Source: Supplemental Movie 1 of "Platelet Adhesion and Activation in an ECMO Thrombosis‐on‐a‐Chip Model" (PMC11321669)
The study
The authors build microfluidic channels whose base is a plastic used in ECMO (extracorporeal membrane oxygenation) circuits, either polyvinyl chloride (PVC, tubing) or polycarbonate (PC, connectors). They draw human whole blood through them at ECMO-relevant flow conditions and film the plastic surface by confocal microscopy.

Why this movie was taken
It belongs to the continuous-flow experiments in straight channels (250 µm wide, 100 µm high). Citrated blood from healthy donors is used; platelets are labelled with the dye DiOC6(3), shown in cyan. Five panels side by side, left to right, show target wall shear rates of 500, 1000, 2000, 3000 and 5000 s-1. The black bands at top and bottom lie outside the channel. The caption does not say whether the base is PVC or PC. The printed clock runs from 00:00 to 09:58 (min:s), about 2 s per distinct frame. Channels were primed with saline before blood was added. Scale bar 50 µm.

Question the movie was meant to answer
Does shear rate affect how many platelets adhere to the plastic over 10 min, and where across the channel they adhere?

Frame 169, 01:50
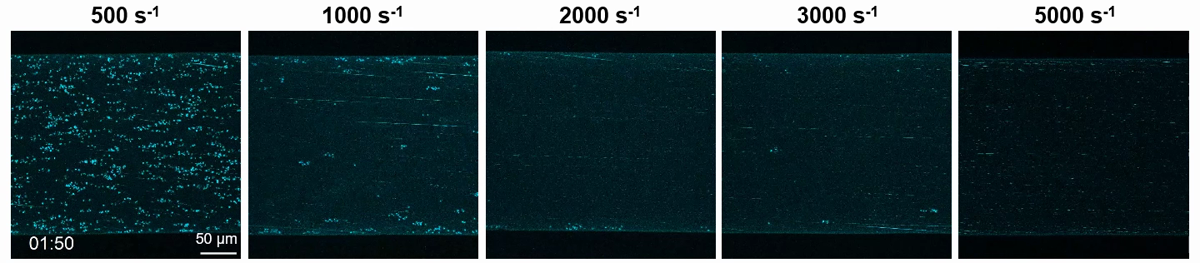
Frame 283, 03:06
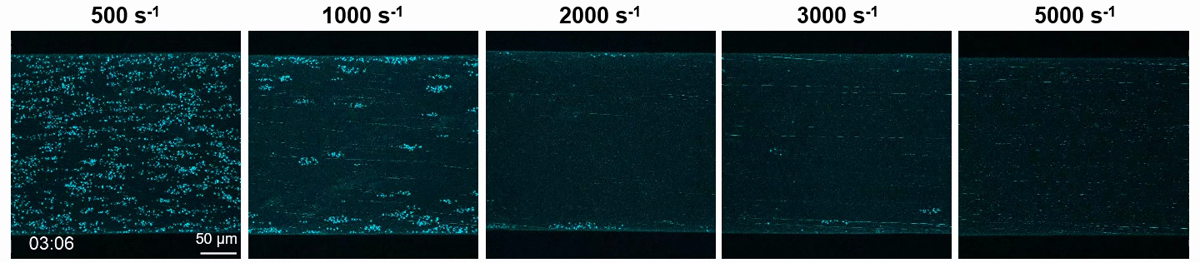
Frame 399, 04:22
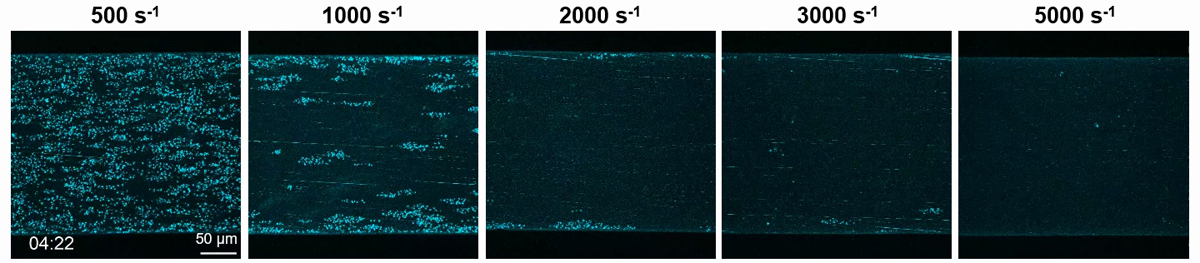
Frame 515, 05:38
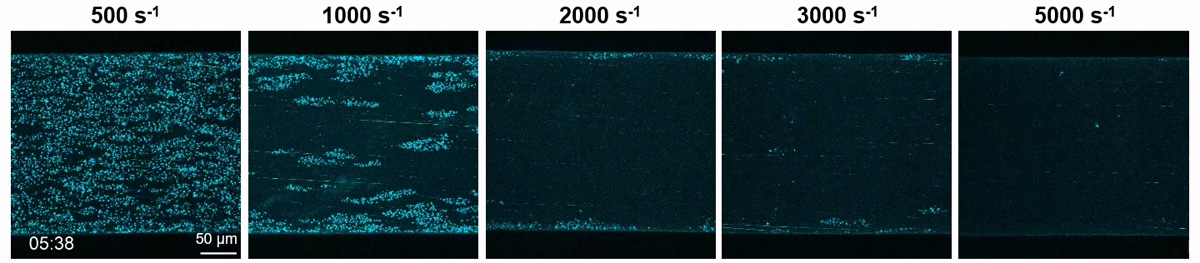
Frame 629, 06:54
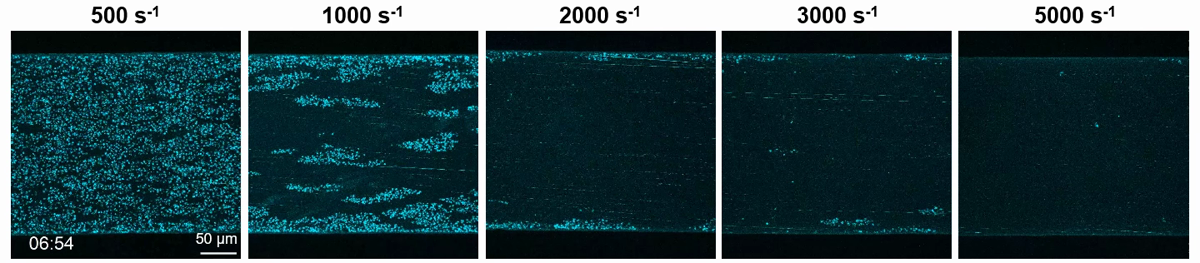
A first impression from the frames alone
Between 500 and 1000 s⁻¹ platelet adhesion changes from capture across the whole base to growth of a few islands. Frames show: at 500 s⁻¹ platelets attach across the whole width and form a nearly continuous layer. At 1000 s⁻¹ almost all gain is on clusters already present by about 01:50 to 03:06, while wide plastic between them stays bare for 10 min despite passing cells. A late group formed from three lined-up cells then grew like the older ones. Inference: doubling shear changes the mode of adhesion as well as its rate. First capture becomes rare, while capture beside an anchored platelet stays efficient, as in nucleation and growth. Known: released ADP, fibrinogen bridging by αIIbβ3 and slower flow behind attached cells can all favour recruitment. Patchy adsorbed protein is a rival explanation, although the late filling of bare lanes at 500 s⁻¹ weakens fully non-adhesive patches there.

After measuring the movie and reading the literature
Faster flow makes platelets land beside earlier arrivals
In one filmed channel at each speed, platelets at the doubled shear stuck alone to bare plastic about twenty times less often, but stuck beside a platelet already there only about half as often, so an even carpet became a few growing islands.

Platelets in the 500 s-1 channel settle everywhere and form a near-continuous layer; at 1000 s-1 they form wall bands and some mid-channel islands with bare plastic between. That observation is real. The cause is less secure: each shear is one channel, and the one other movie with enough events at nominal 1000 s-1, after an expansion, is dispersed like 500 s-1 (Movie 3). Movie 2 is inconclusive. Replicates, intermediate shears, blockers and protein maps could not be tested.

I corrected drift, removed passing cells with a temporal median, and counted lasting attachments per unit of bare plastic against distance to the nearest attached cell. Using bare area allows for cover already present. Early at 500 s-1, a platelet lands far from others (26-34 events per 10^4 µm2 per min) almost as readily as beside one (33-35). At 1000 s-1 the near rate is about 15-25, but beyond 12 µm only about 1. The near/far ratio is 1.5 (CI 1.0-2.2; 70 and 41 events) at 500 and 18.9 (12.6-31.4; 127 and 22 events) at 1000; across thresholds it stays 1.5-1.7 against 12-19. So isolated capture drops about 20-fold (13-fold at the strictest threshold) and adjacent capture about two-fold. This is better described as loss of first capture than as a new process, since 500 s-1 also shows a weak neighbour effect and an early downstream lean.

Within the 1000 s-1 channel isolated landing is about ten-fold higher beside the side walls, where flow is slower, though the wall itself may help; adjacent landing varies little. Arrival order follows distance from the seed in 6 of 9 islands.

Patchy plastic or protein is a poor sole cause: rates fall with distance even inside areas that later become islands, apart from a few far events, and in the authors' stop-flow figures plastic seeded at rest then fills in at 1000 s-1. Rest may also change the protein layer, and on PC that gain was not significant. The chemical or flow mechanism is untested.

The source paper already describes and pictures the change from monolayer to clusters on both plastics, and says cells attached 'adjacent to existing platelets' after stop-flow. It measures total area only. What is added is the size of the gap between first and adjacent capture in this movie. On fibrinogen-coated glass adhesion instead rises from 500 to 1500 s-1 (PMC1868016). Several figures, including S4A, were not opened. Verdict: a quantified extension of a reported pattern, expected in principle.

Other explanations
1) Pre-existing adhesive patches: for, islands stay in place, and far landings inside the eventual islands are above the channel mean (5.9, 9.4 and 37.5 at >30 µm, on 9, 3 and 1 events; conditioning on the outcome inflates these). Against, inside the same areas the rate falls from 33-41 at 5-8 µm to 6-16 at 12-20 µm, and seeded plastic fills. As sole cause about 0.1; as a bias on where seeds land, open.
2) No new mode, only fewer first captures with neighbour growth present at both shears: 500 has a weak neighbour effect (1.5-1.7) and the same early downstream lean. About 0.6 as the right wording; this narrows the first reader's 'mode change' and is a form of the best explanation, not a separate cause.
3) Donor, chip or platelet-count difference between panels: cannot be excluded, one channel each. Islands at 1000 recur in figures and the text presents them as representative of n=5 donors. About 0.15.
4) Upstream history or true local shear rather than nominal shear: favoured by Movie 3. About 0.2 that it matters as much as nominal shear.
5) Counting artefact from crowding: loose count 458 events for 262 net; strict count 189; contrast survives three thresholds. About 0.03.

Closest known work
PMC11321669 (source; opened) is the nearest: same pattern and 'adjacent to existing platelets' after stop-flow. Left as new: the attachment rate by distance, at two shears.
PMC1868016 (opened, passages): nearest other paper opened; whole blood on fibrinogen-coated glass, adhesion rises 50 to 500 to 1500 s-1 and is blocked by abciximab. Differs: saturating coat, no spatial analysis, opposite shear trend.
PMC5409849 (abstract opening only): coated agonist upstream primes downstream adhesion; primer is not an adherent cell.
PMC3788741 (abstract opening only): simulated flow slows upstream and downstream of a thrombus; possible physical cause, no plastic or seeding.
PMC4109023 (abstract opening only): thrombus types on 52 surfaces; no neighbour-distance test seen in the abstract.
From memory, untested: shear-limited arrest on fibrinogen and platelet tethering to adherent platelets are classic, so the principle is expected.

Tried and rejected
Transient-arrest test: 8 of 13 isolated stops lost at 1000 vs 0 of 33 at 500 looked like poor retention; the image strip showed mainly streaks in frames repeated in the file, so it is dropped. Loose event count over-counted in crowding; replaced. First drift fit failed; redone. Island arrival order: 3 of 9 not significant (rho 0.13, 0.22, 0.37). 2000 s-1: 4 mid-channel spots at 590 s, too few. Movies 2 and 3 gave no clean repeat. Not run: random-placement null for the seeded fraction, measurement of the still figures.

